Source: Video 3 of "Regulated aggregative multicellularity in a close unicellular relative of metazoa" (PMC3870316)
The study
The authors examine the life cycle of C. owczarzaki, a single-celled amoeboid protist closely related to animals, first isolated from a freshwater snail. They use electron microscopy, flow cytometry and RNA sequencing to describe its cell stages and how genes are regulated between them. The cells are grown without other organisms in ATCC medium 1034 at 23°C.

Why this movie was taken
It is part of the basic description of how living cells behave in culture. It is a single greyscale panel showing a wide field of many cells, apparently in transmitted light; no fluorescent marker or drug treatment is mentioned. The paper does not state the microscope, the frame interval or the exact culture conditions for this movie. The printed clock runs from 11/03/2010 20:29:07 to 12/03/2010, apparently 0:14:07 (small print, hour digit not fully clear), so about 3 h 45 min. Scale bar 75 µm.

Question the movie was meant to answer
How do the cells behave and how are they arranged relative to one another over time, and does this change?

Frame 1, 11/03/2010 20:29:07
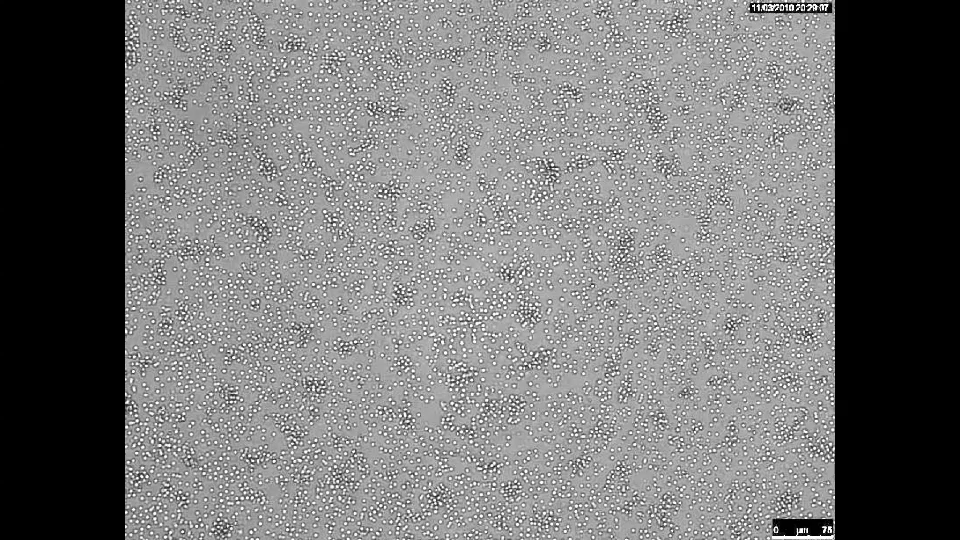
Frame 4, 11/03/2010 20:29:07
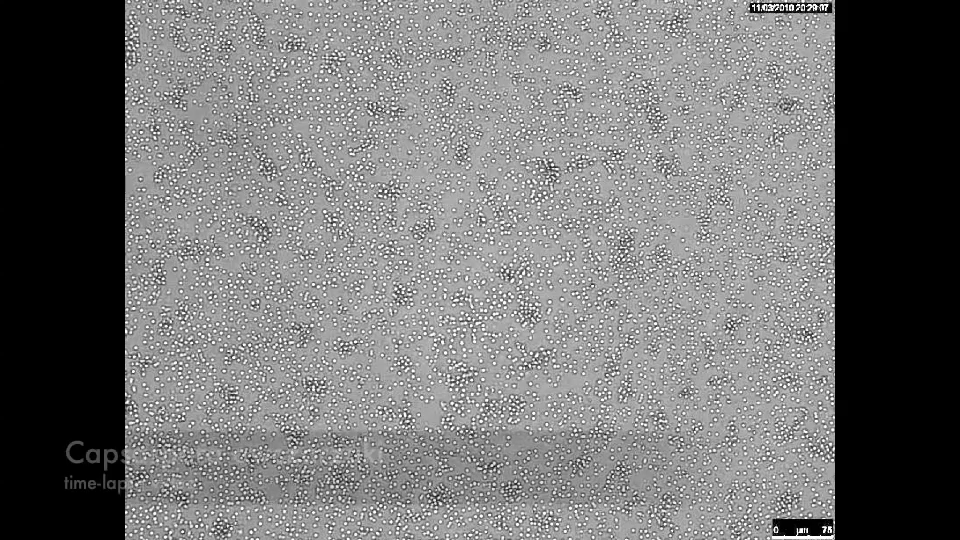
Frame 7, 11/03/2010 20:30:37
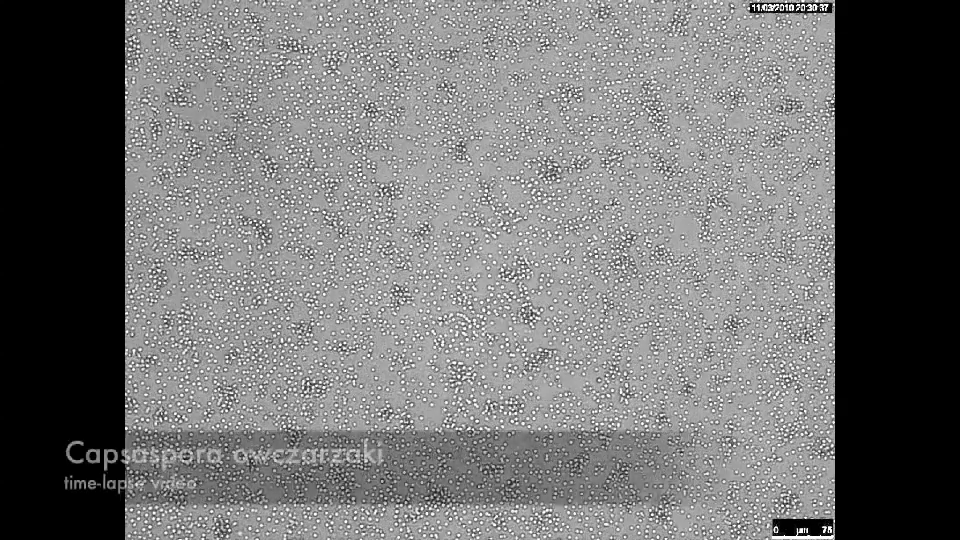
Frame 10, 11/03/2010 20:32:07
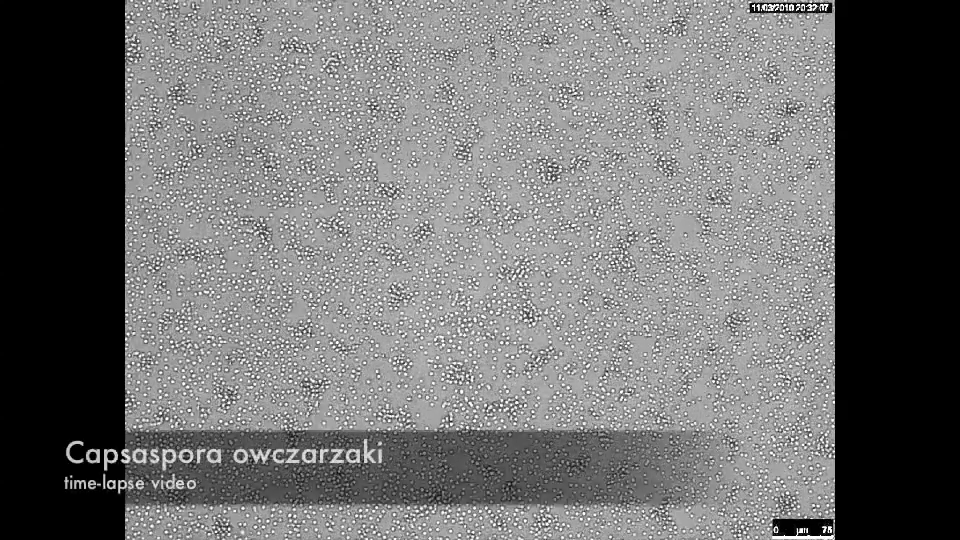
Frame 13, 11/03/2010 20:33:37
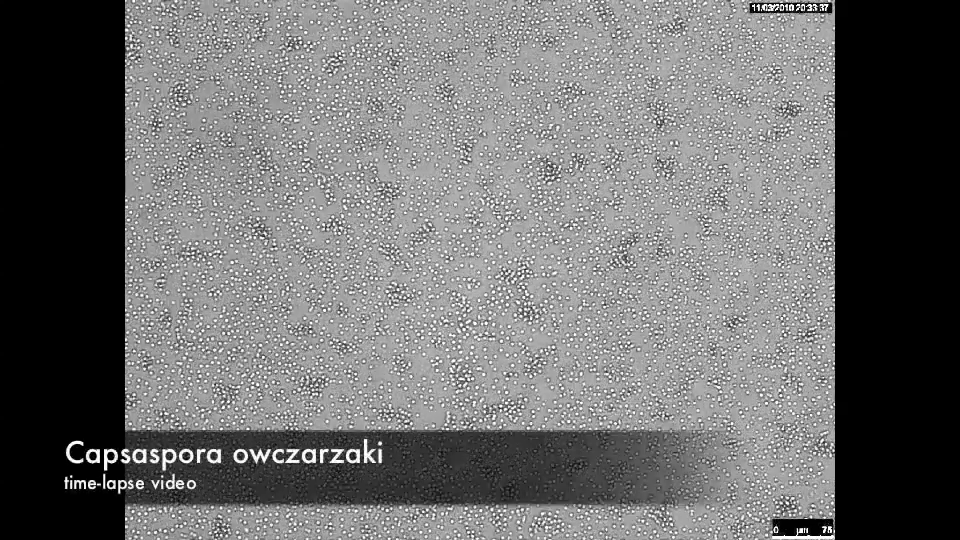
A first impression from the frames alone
Single cells become more evenly spaced while others stay tightly packed, as if cells have two interaction states. Late close-ups show free cells separated by fairly regular gaps, whereas early ones contain more chains, touching pairs and irregular gaps. The earlier measurement gives nearest-neighbour spacing rising from about 1.43 to 1.55 times the random expectation, with no fall in free-cell density. Finite cell size gives some regularity but not the increase. Cells a few micrometres away are within reach of filopodia known from other work. Cells may thus keep apart when single yet stay together in clusters. That the same population shows spacing and cohesion side by side is unexplained by the notes.

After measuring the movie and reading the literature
Free Capsaspora cells grow more evenly spaced
In one filmed culture, single Capsaspora amoebae between clumps kept moving for almost ten hours yet settled into an increasingly regular arrangement about 8 micrometres apart, for a reason the film does not show.

In this culture single amoebae share the dish with compact clusters. Two limits come first. This is one field of one culture: the only other aggregation movie shows the opposite trend at face value, but its images degrade until cells cannot be detected. And no test of mechanism is possible without labels, fixed cells or inhibitors.

The observation itself is sound. I used only unblended frames and masked clusters at several strictness levels. The spacing index rises from about 1.44 to 1.56. It rises in 12 of 12 tiles of the field, including all 6 in which free-cell density fell. The rise is not strictly monotonic from the first frame under the strictest masks, which dip before climbing.

The pair correlation gives more detail. Near-contact neighbours become about half as common, a preferred distance near 8 um strengthens from 1.34 to 1.84, and a weak second shell appears. The peak grows in 3 of 3 density classes. Visible cell size is constant at about 5.5 um. On rendered cells the detector finds touching pairs, although halos push them slightly apart.

Is it merely crowding? Discs of the visible size do not give the rise or the 8 um peak. Yet no single hard disc fits: a disc wide enough to give the late index would allow no close pairs, whereas about 13% of late free cells still have one. Is it sorting of knots into clusters? Partly: linked groups decline, but the rise remains far from clusters and after removing groups or all close pairs. Slowing is not supported.

The free cells are a mobile, liquid-like layer that loses its positions in minutes while its order builds for hours. Close pairs separate faster than a shuffled null, but at 4-5 px this is not clearly stronger late than early. I therefore claim a sharpening preferred distance, not a proven strengthening of repulsion.

My inference is an exclusion zone wider than the visible body. Filopodia could supply it: Figure 3 shows long ones, and the nearest paper I opened describes filopodia linking neighbours, whose retraction pulls cells together. An unseen cell margin, contact-triggered turning, soluble signals or selective loss of sticky cells would also fit. 'Two interaction states' describes coexistence correctly, but no cell was followed from one to the other.

The source paper shows the movie only as aggregation, and none of Figures 2, 3, 4 and 4 supplement 1 plots spacing. I found no free-cell spacing measurement for Capsaspora in the passages read. Dispersal by contact repulsion is known in animal cells. What is new is a measured, rising order in one Capsaspora culture, cause untested.

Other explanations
1. Finite size alone (hard discs of the visible diameter): near the early index but not the rise or the 8 um peak. Unseen widening of a flat cell margin or surface coat is not excluded: 0.2.
2. Sorting of chains and knots into clusters: contributes. Strict-mask area falls 17.5%->11.7%, linked groups 16.7%->9.5% of cells. Removal of groups or pairs leaves a rise, but cannot exclude that less cohesive cells are left behind as free cells. Contributor 0.7; sole cause 0.15.
3. Fewer recent divisions, so fewer sister pairs: Figure 2 shows falling proliferation over days, but the culture age here is unknown. Removing all close pairs leaves the rise. Sole cause 0.1.
4. Cells slowing: not supported. The self-part of the displacement distribution falls from 3.4-3.7 to 2.6-2.7, meaning no less movement; rms steps of about 1.6 px are uninformative because matching was capped. 0.05.
5. Recovery after plating or disturbance: mechanical relaxation alone looks too fast, since positions are lost in minutes; slow biochemical recovery or conditioning of medium is possible. 0.2.
6. Detector, focus or compression: constant profile and frame quality, high synthetic recall; compression not modelled. 0.04.
Rivals overlap with each other and with the best explanation; values do not sum to one.

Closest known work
Nearest opened: PMC13171883 (passages). Same: neighbouring Capsaspora cells stand apart but are linked by filopodia, and retraction of linked filopodia pulls them into clusters within seconds. Left as new: measured preferred spacing of free cells and its rise over hours.
PMC10959527 (opened, passages): Hippo kinases set packing inside aggregates through actomyosin; not free cells.
PMC12422584 (opened, passages): chemokinesis depends on cell density but not contact; speed, not spacing.
PMC13366479 (opened, passages): Ministeria aggregates through interconnected filopodia; no free-cell spacing found.
PMC4398973 (not opened, abstract): contact inhibition of locomotion disperses Drosophila hemocytes; same general kind of dispersal, another organism.
PMC3870316 (source): no spacing analysis.

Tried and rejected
Blended frames dropped. First cluster mask too small, replaced after overlay. First chain-removal script returned no output, rerun lighter. Video 2 at a low threshold picked up points between cells; at a higher threshold its index falls with detected density, so late values were not used, and its early 5.25 px peak coincides with the halo artefact. Attraction or tethering at 8 um: not needed, since the peak is weakest in sparse areas and strongest in dense ones, as repulsive packing predicts. 'Close-range push grows stronger': not supported at 4-5 px.

